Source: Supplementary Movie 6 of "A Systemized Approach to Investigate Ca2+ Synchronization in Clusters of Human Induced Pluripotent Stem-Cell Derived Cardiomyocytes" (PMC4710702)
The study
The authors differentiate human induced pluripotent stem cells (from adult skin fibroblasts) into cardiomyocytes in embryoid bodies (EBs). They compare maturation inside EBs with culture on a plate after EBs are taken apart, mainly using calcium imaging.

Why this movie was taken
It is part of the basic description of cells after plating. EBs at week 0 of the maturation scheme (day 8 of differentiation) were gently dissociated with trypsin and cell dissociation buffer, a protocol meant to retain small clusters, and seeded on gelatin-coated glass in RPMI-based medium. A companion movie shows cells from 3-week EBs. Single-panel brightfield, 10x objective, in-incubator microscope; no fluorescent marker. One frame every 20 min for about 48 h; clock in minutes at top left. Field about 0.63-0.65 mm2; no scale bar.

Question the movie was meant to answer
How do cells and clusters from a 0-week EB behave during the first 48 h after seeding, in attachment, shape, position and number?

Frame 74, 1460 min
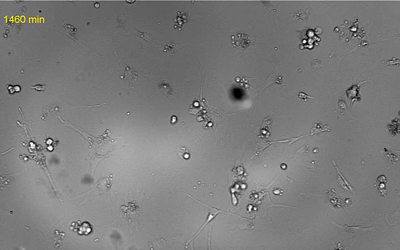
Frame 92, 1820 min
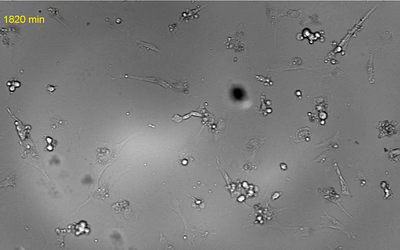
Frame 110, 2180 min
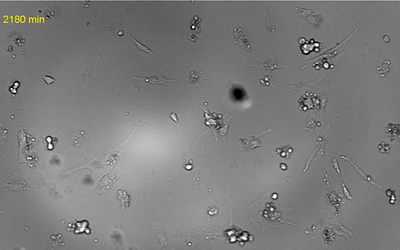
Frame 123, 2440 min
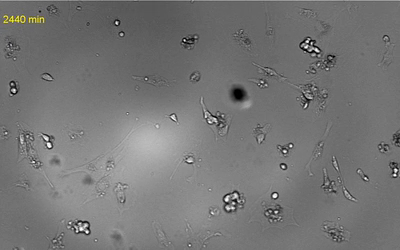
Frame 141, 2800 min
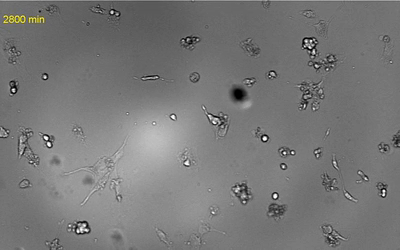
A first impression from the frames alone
A compact cell ball migrates out as a unit, reverses, and returns along its own trailing process. Seen: the group gathers into a refractile ball by about 1880 min, travels roughly 150 µm to the lower edge by 2180 min with a thin process behind it, then moves about 90 µm back and stops near that process's far end by 2440 min. It stays cohesive throughout. Inference: basal or edge cells supply traction, and the process may act as an elastic or contractile tether. A field-wide drift is unlikely because neighbouring round cells keep their positions. Cluster migration is known, but a reversal toward its own tether is not explained by the background.

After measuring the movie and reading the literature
A cell ball crawls out and turns back
One clump of stem-cell-derived heart-lineage cells crawled about 130 µm, stopped next to another cell and crawled back along its own path; its thin tail probably grew out again as a new front, although a simple pull on that tail cannot be excluded.

Limits first. This is one ball and one reversal, in unlabelled brightfield at 20 min steps. Which cell owns the strand, and what force moves the ball, cannot be tested here.

The movement is real. Several small groups gather into a ball, which travels about 130 µm to the lower edge by 2180 min and comes 87 µm back by 2440 min. Fixed marks move no more than a pixel. The first reading was wrong on one point: the ball does not stop then but creeps on, for 118 µm in all.

The tether idea is weakened, not excluded. As the ball left, the strand's visible far end came nearer the ball, and a speck stayed on the path. At 2260 min the strand was clearly longer again; later its tip fanned out beyond its first position, and a second strand had appeared on the opposite side. That suits a crawling cell that swaps front and rear, with the old tail as new front. Against this, the ball began returning 40-60 min before the strand was clearly longer. An averaged test still finds a faint thread near the speck at 2140-2180 min and is inconclusive for the next hour. Speed rose only from 21 to 28 µm/h around 2260 min and then fell, so a contractile pull remains possible.

Three comparisons in the same movie are helpful but by eye. One cluster plainly rides on a spindle cell whose long end changes side. Rounded bodies move down and back along another spindle, where the process looks anchored, which fits a pull as well. A lone spindle cell shuttles between its ends. A fourth reversing cluster lacks a single retraced strand. The automatic survey missed the ball's own reversal, so no rate can be given.

A flat extension of the lower-left cell meets the ball just before the turn and then ends as a rounded tip. Collision is a reasonable trigger, but it is one event.

Video7, the only independent movie, has two smaller returns of about 30 µm and no clean repeat. Video8 is a crop of this recording.

The paper reports that cells changed shape and migrated, and prints this field at 6 h steps, without describing reversal. The nearest paper I opened shows Schwann cells reversing with the tail becoming the new leading process. What remains new is only that a multicell cardiac-culture ball does this, once. A membrane label for the strand's owner and a count of reversals with and without collision would decide it.

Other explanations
1. Contractile or elastic pull on an anchored process (first reader): about 30% as main driver. For: same line, nearly still tip during the first 60 min, possible unresolved thread, steadily falling speed after f118. Against: visible tip later lies beyond its earlier place, new opposite strand, ball does not stop at the tip. It can also be the first step of a polarity swap.
2. Contact inhibition as trigger (compatible with either): about 35%. Against: one event; the other cell stays near.
3. Residue or matrix left on the path steering the return: about 25% as contributor. For: regrowth passes the speck. Against: a straight bipolar cell would do so anyway; no test of the residue.
4. Strand of an unrelated cell: about 7%. It stays in line with and joined to the ball in most scored frames; ownership unlabelled.
5. Drift, flow or a floating ball: under 3%.

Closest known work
Nearest, opened at passages: PMC3522601, single bipolar Schwann cells; sometimes 'the original trailing tail becoming a new leading process'; 12.5% of 16 controls reversed. Same: tail becomes front. Differs: single cells, no carried clump.
PMC8257581 (opened at passages): single MDCK cells oscillate inside their own footprint on printed lines. Same: return over own path. Differs: single cells, printed lines.
PMC7153896 (opened at passages): single cells on short lanes stop and repolarise from the opposite edge. Differs: imposed boundary.
Not opened, abstracts only: PMC3773336 (collision assay), PMC10431708 (tracks left by fibroblasts), PMC8918985 (non-adherent followers of leader cells).
Left as new: only that the thing reversing is a multicell ball in a cardiac differentiation culture, n = 1.

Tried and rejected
Strict ridge detector: rejected, missed strands visible at f106 and f114. Kymograph in a check saturated on the strand. Averaged gap test: did not prove the strand withdrew; claim weakened. Claim that the speed order rejects elastic recoil: withdrawn after the masked track.
Cluster survey (21 main tracks, 10 in Video7) FAILED its positive control: this ball's track was cut at f104 and its reversal was not flagged, so it gives no rate. It flagged three large returns (over 30 µm) in the main movie: f26-62 right side (63 out, 68 back; changing edge cells, no single retraced strand), f21-64 (46, 34; cluster on a spindle cell) and f55-82 (42, 37; bodies along a spindle). Video7 gave f21-68 (37, 31; faint strands above, other cells join) and f90-118 (28, 28; swinging chain of cells). My earlier statement of only one other large reversal was wrong.

